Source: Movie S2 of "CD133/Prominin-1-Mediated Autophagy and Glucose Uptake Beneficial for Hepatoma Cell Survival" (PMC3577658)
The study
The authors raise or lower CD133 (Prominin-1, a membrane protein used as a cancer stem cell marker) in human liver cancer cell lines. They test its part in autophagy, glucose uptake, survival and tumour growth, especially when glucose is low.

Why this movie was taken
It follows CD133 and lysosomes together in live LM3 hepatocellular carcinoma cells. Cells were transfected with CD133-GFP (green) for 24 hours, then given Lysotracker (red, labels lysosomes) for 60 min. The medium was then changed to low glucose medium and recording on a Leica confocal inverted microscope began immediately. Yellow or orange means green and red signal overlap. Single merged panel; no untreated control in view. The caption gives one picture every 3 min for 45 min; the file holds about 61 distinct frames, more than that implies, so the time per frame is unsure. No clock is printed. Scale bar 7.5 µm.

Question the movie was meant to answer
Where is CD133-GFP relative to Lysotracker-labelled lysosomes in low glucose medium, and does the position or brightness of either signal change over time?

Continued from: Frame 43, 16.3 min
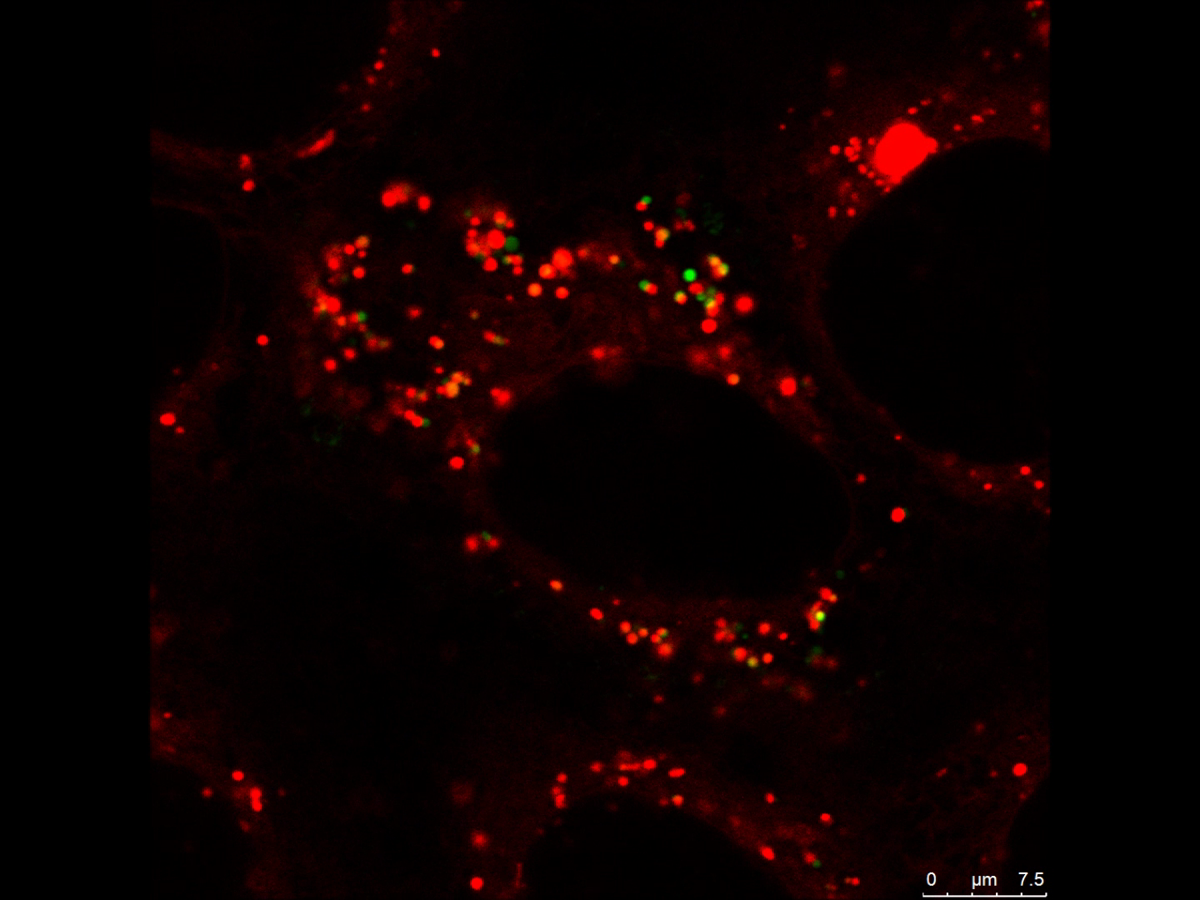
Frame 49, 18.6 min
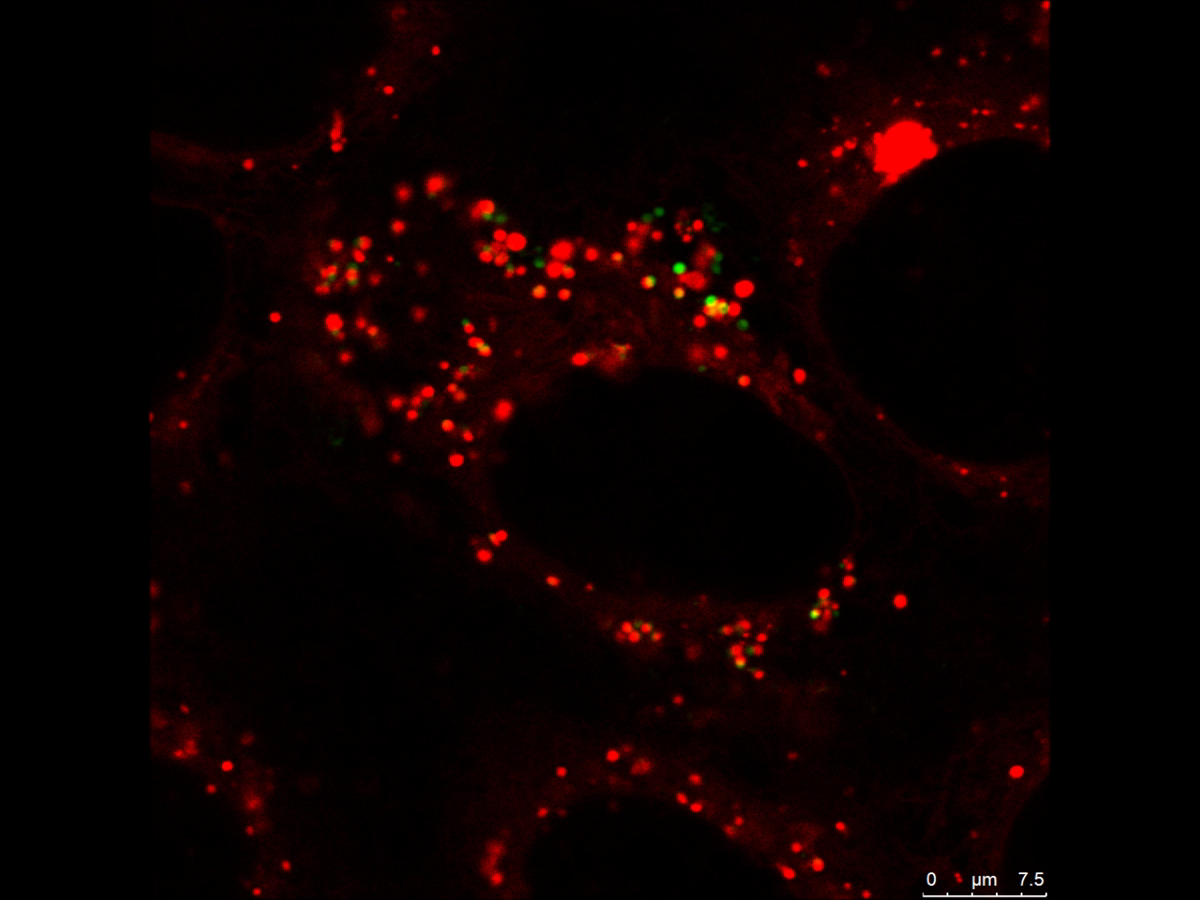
The LM3 cell is gathering CD133 and lysosomes more tightly in two places while losing contacts elsewhere, so low glucose still brings no clear net delivery. In the arc, CD133 vesicles and lysosomes have packed into a bright, partly double-positive cluster at the end beside the neighbour with the large acidic body. Nearby, a CD133 vesicle that abutted a lysosome has probably become a double-positive punctum almost in place, through fusion, acidification or stacking in depth.

The bright CD133-only vesicle has shifted by less than 1 µm without gaining Lysotracker, so being close to lysosomes does not by itself make a CD133 carrier acidic.

The double-positive punctum at the nuclear edge, if it is the one now slightly displaced, is mostly Lysotracker, so it is no longer my best candidate for retained CD133. It has dimmed through several steps with steady Lysotracker, which suits quenching or degradation better than one abrupt separation. The small punctum near the arc's top persists with much of its CD133-GFP and is a stronger candidate; bleaching alone should not spare one and fade the other.

Below the arc, the dim CD133 vesicle between two lysosomes is no longer visible. Across the nucleus, the bright double-positive punctum remains, and a neighbouring mixed group is more compact.

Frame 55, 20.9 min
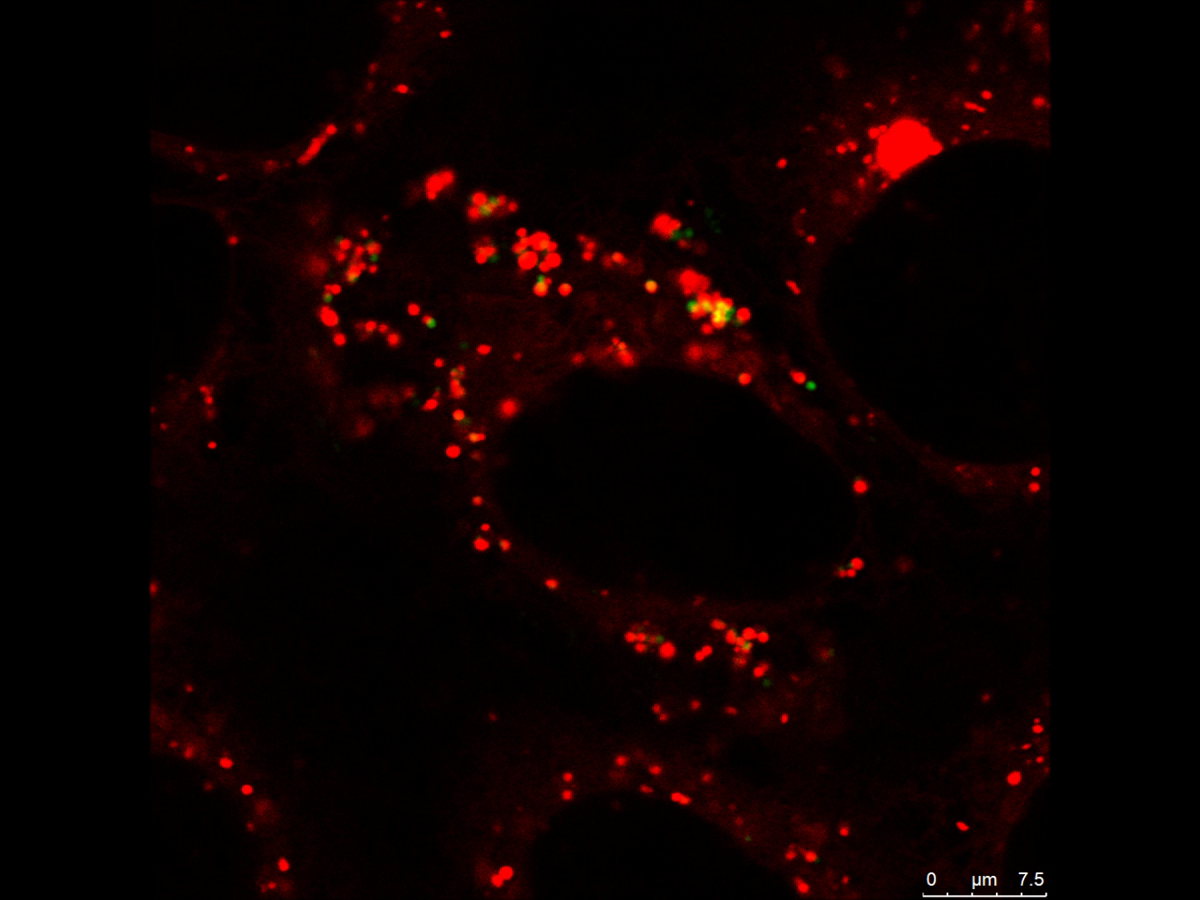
The LM3 cell is concentrating more of its CD133 with lysosomes at the arc's end beside the neighbour with the large acidic body, the clearest local gain in overlap so far, while overlap is lost across the nucleus. The partly double-positive cluster has outlasted the reshuffling, and is now larger and brighter; it holds about a third of the cell's visible CD133-GFP, which keeps falling elsewhere. The CD133-only vesicle nearby has left its place. It may have joined the cluster, where fusion or acidification could add overlap, but crowded vesicles stacked in depth would look the same.

A bright CD133-only vesicle now touches a nearly stationary lysosome between the nucleus and the neighbouring cell. It could be the same vesicle after roughly 10 µm of transport, or another from a different depth.

Two small double-positive puncta on the nuclear side of the arc have barely moved, supporting stable residence in acidic compartments. Across the nucleus, the bright double-positive punctum has disappeared and the mixed group is dominated by Lysotracker. Degradation, quenching or movement out of focus could explain this, so a cell-wide response to low glucose remains unproven.

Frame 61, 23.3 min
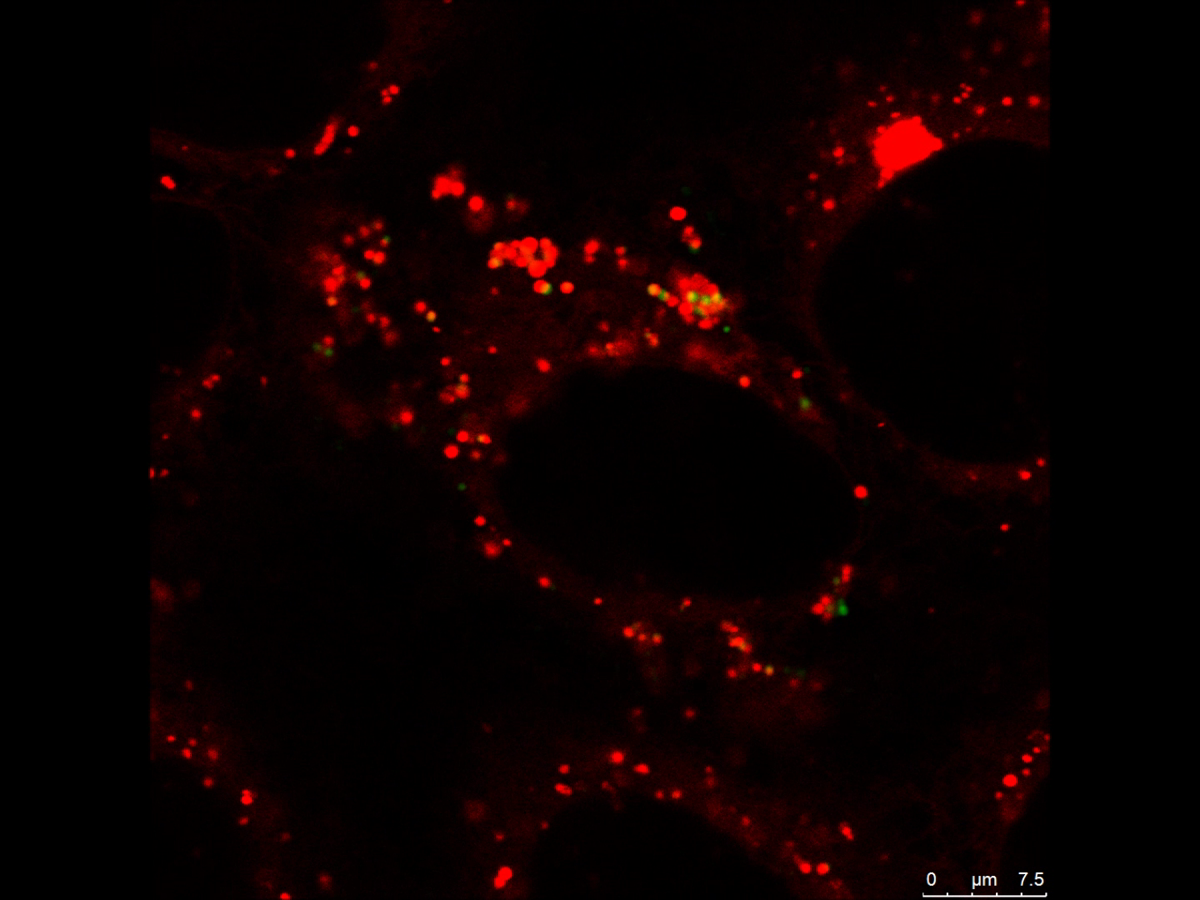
The LM3 cell is packing lysosomes more tightly around the CD133 cluster at the arc's end beside the neighbour, but with less strong overlap. Lysosomes that lay beside it now surround several smaller double-positive spots, so last step's gain looks more like crowding than completed delivery. Fusion followed by acid quenching of GFP could also reduce the overlap, as could a shift in depth.

Of the two stable double-positive puncta, the one nearer this cluster persists, now with a CD133 vesicle beside it. The other shows CD133 beside the acidic compartment, on a different side than before, so I overstated its stable residence: it is more likely a docked pair that turned. Across the nucleus, the isolated lysosome that has kept its place at the nuclear edge has now lost nearly all the CD133-GFP it carried at 7.0 min, while most of its Lysotracker remains, the plainest loss within one compartment so far.

Between nucleus and neighbouring cell, the CD133 vesicle now lies nearly 2 µm from its lysosome and is dimmer, so that contact probably ended without fusion. At the far end of the nucleus, lysosomes have gathered with a bright CD133-only vesicle, probably brought by transport or into focus. Low glucose still yields no clear net delivery.

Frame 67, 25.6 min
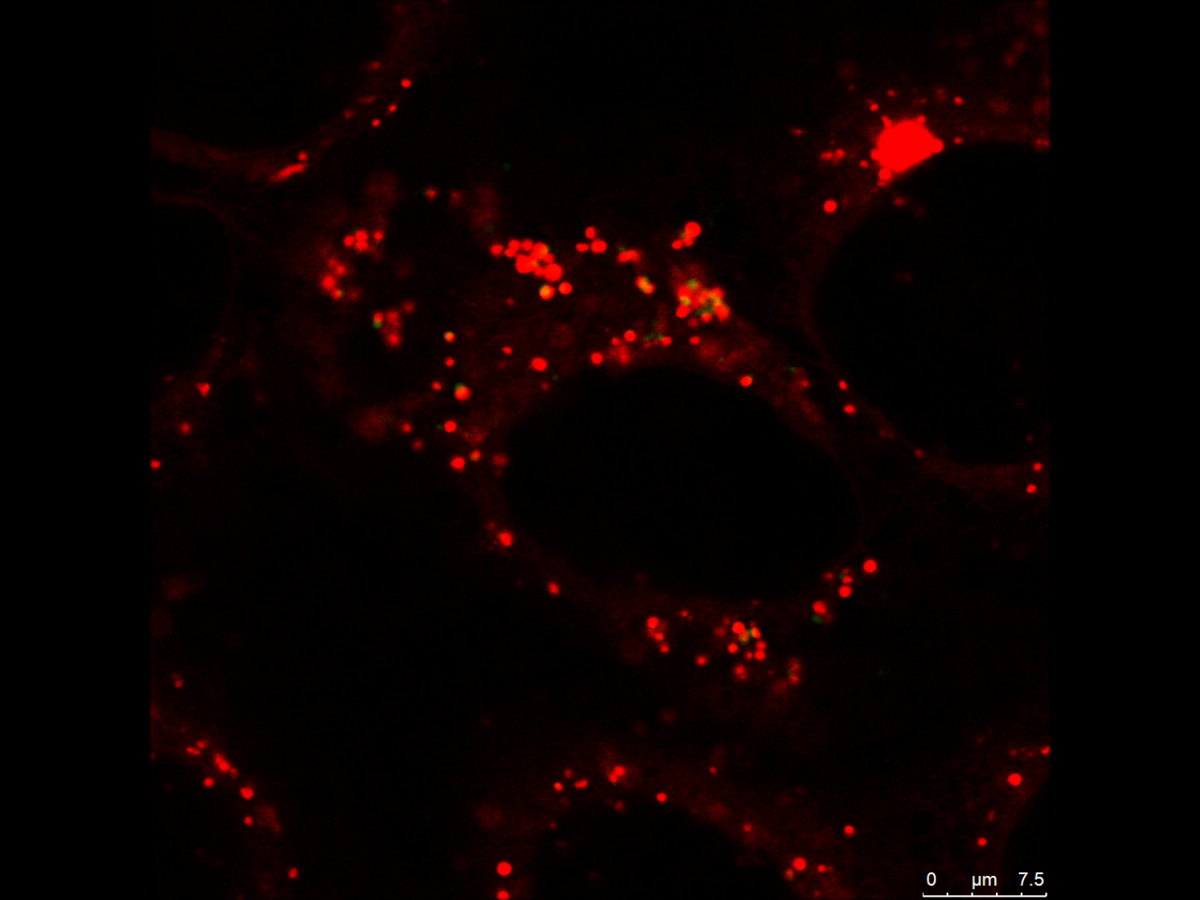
The LM3 cell has lost most of its bright CD133-only vesicles, and what CD133 remains visible, under a tenth of the starting signal, lies mostly against or within lysosome groups. This fits continuing delivery, with quenching or degradation dimming GFP, but selective loss from the focal plane could leave the same pattern. At the far end of the nucleus, the brightest CD133-only vesicle is gone and only a faint trace touches a lysosome. The CD133 vesicle between nucleus and neighbouring cell has also vanished.

The cluster at the arc's end beside the neighbour stays in place with weaker CD133, while Lysotracker remains strong, so acidity persists there. The pair I called docked is double-positive again almost in place. Fusion is possible, but its changing geometry still favours close contact. Across the nucleus, lysosomes have gathered around small CD133 spots.

A large lysosome group outside the arc has disappeared or blurred, so depth changes matter. One further dimming, with photobleaching also possible, does not establish a low-glucose response.

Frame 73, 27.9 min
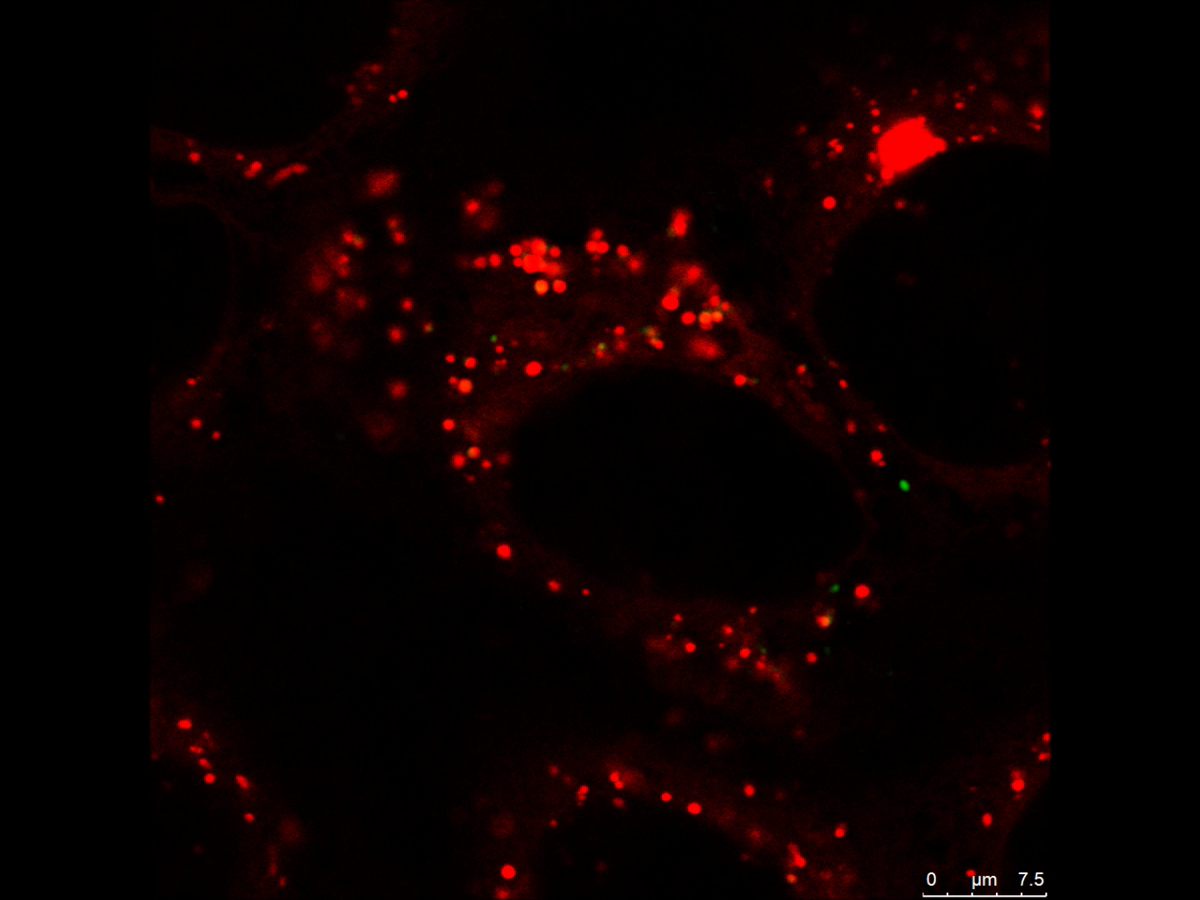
The LM3 cell again shows a bright CD133 vesicle outside acidic compartments, so not every carrier has been delivered, although visible CD133-GFP in the cell as a whole has fallen by more than a quarter in this step. The CD133-only vesicle has appeared between the nucleus and the neighbouring cell, about 2 µm from the nearest lysosome, and a smaller one lies at the far end of the nucleus near a double-positive punctum. They could be recycling or newly made carriers, or vesicles that moved into focus; they need not be those that vanished before.

The dense cluster at the arc's end beside the neighbour has opened into separate lysosomes with only a few double-positive puncta, which favours crowding over wholesale fusion there. In contrast, one double-positive punctum paired with a lysosome below the arc's large lysosome group has hardly moved, and a lysosome that wore a CD133 cap is now weakly double-positive. Fusion or rotation of a docked pair could explain the second case. Across the nucleus, lysosomes have spread and blurred with little CD133. Low glucose still shows no sustained net delivery.

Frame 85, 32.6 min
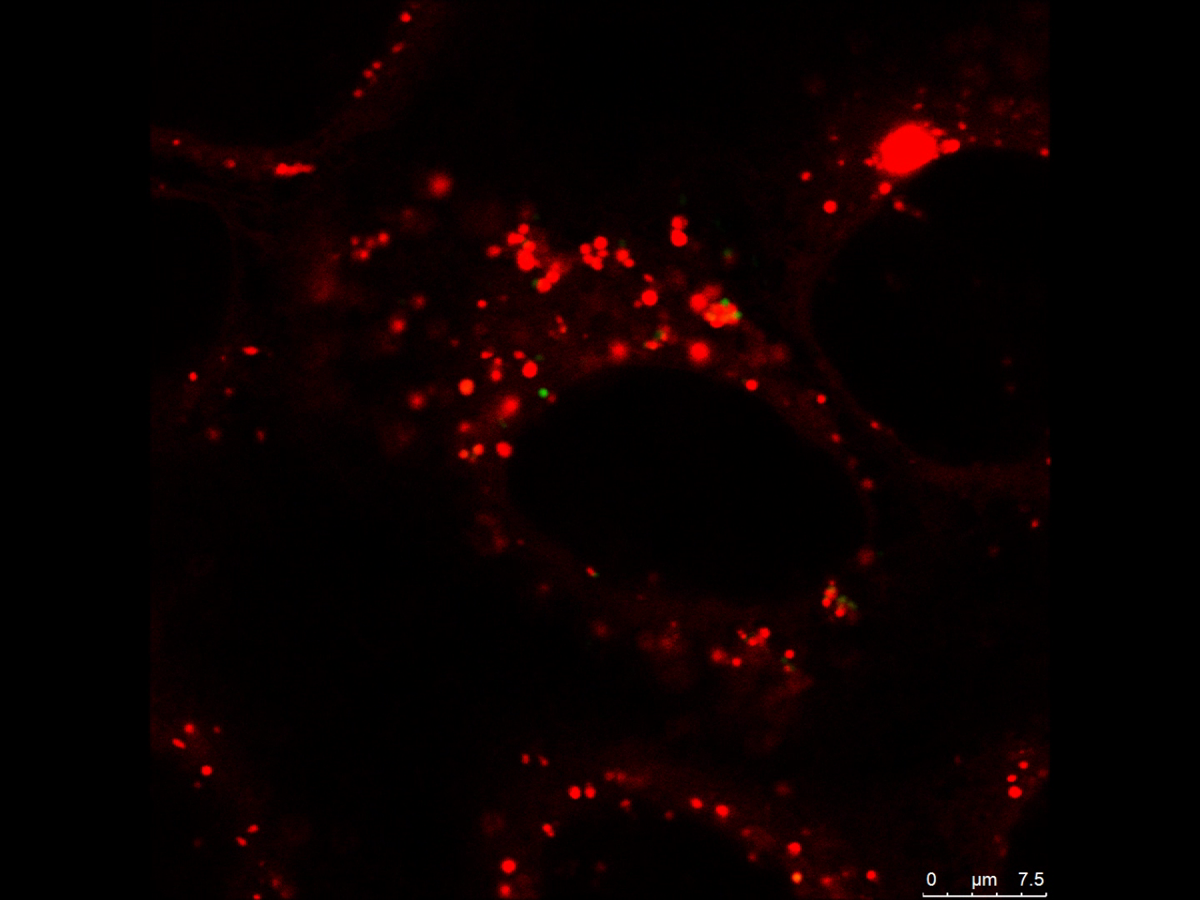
The LM3 cell has regathered lysosomes and CD133 vesicles at the arc's end beside the neighbour, so the opening of that cluster was reversible. Bright double-positive puncta first formed at its edge, then a compact, partly double-positive mass with CD133 along one side. Fusion is possible, but crowding remains enough to explain it. At the far end of the nucleus, scattered organelles have likewise drawn into a tight group, with CD133 mostly between lysosomes rather than inside them.

The punctum below the arc's large lysosome group stayed double-positive at first, but now CD133 lies beside a lysosome there, so its overlap was probably docking or stacking. In contrast, the lysosome that had worn a CD133 cap has stayed in place and become mostly Lysotracker, compatible with GFP quenching or degradation, or with CD133 separating.

The CD133-only vesicle near the neighbouring cell has gone. Midway, a lysosome about 3 µm away at the nuclear edge wore a CD133 cap that then vanished too, so the vesicle may have met that lysosome, but the link was not seen. Another CD133-only vesicle is bright beside the nucleus. Low glucose still shows no sustained net delivery.

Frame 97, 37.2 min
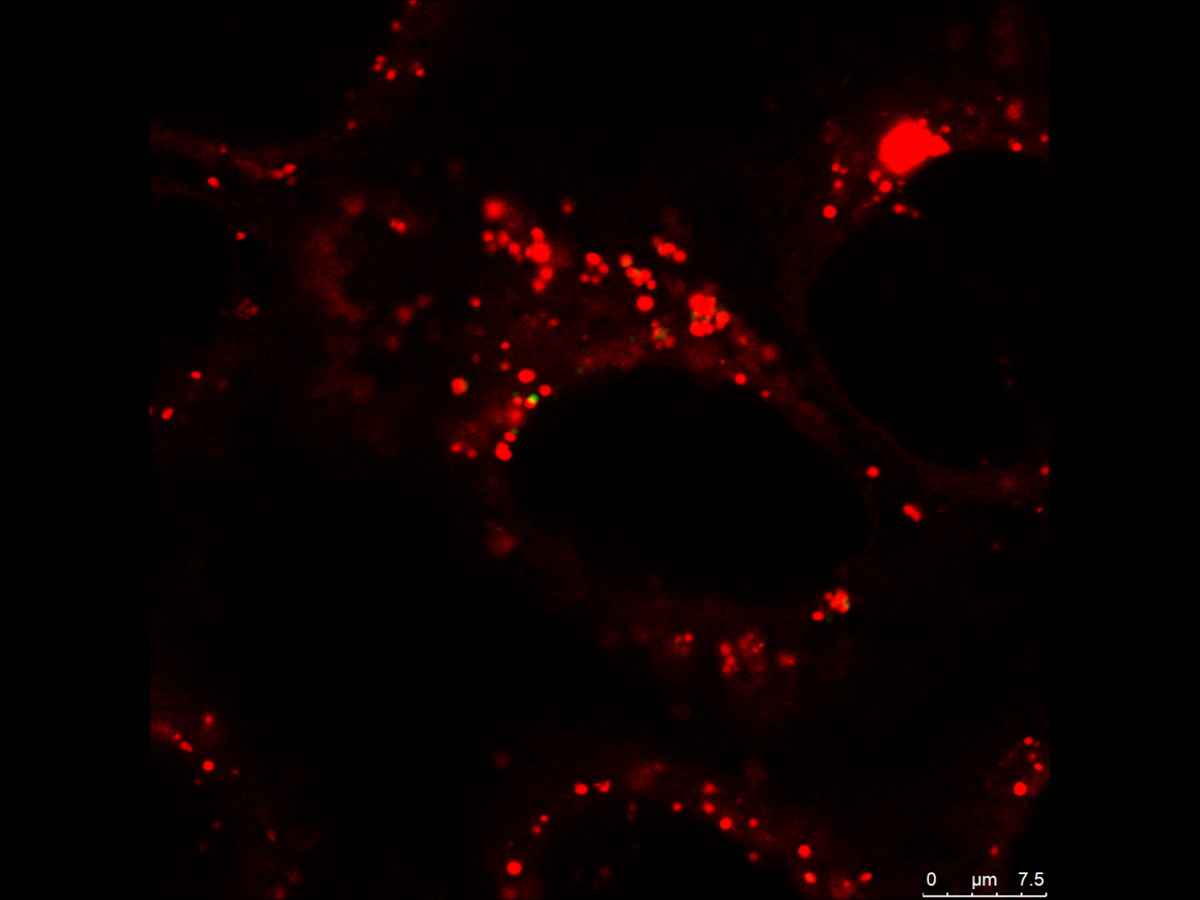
The LM3 cell brings one of its last bright CD133-only vesicles into contact with lysosomes, but does not clearly fuse it with them. The vesicle beside the nucleus, or one replacing it, first appeared double-positive within a lysosome group at the nuclear edge. CD133 now dominates there again, with Lysotracker on only part of it, which favours docking or stacking in depth over stable acidification. A second CD133-only vesicle appeared midway about 1 µm from a lysosome between the nucleus and the neighbouring cell, and has gone again.

Elsewhere visible CD133 has dwindled. At the arc's end beside the neighbour, the cluster first kept a few double-positive spots and now holds only faint CD133 ringed by strong lysosomes. A dim CD133 vesicle above it became double-positive, then vanished, and at the far end of the nucleus CD133 is reduced to small spots among packed lysosomes. Delivery followed by quenching or degradation fits, but so do focal drift and photobleaching. A mixed group between arc and nucleus has stayed nearly in place, probably a longer-lived contact. Focused lysosomes remain strongly acidic, so reduced CD133-GFP is not accompanied by an evident loss of acidity there.

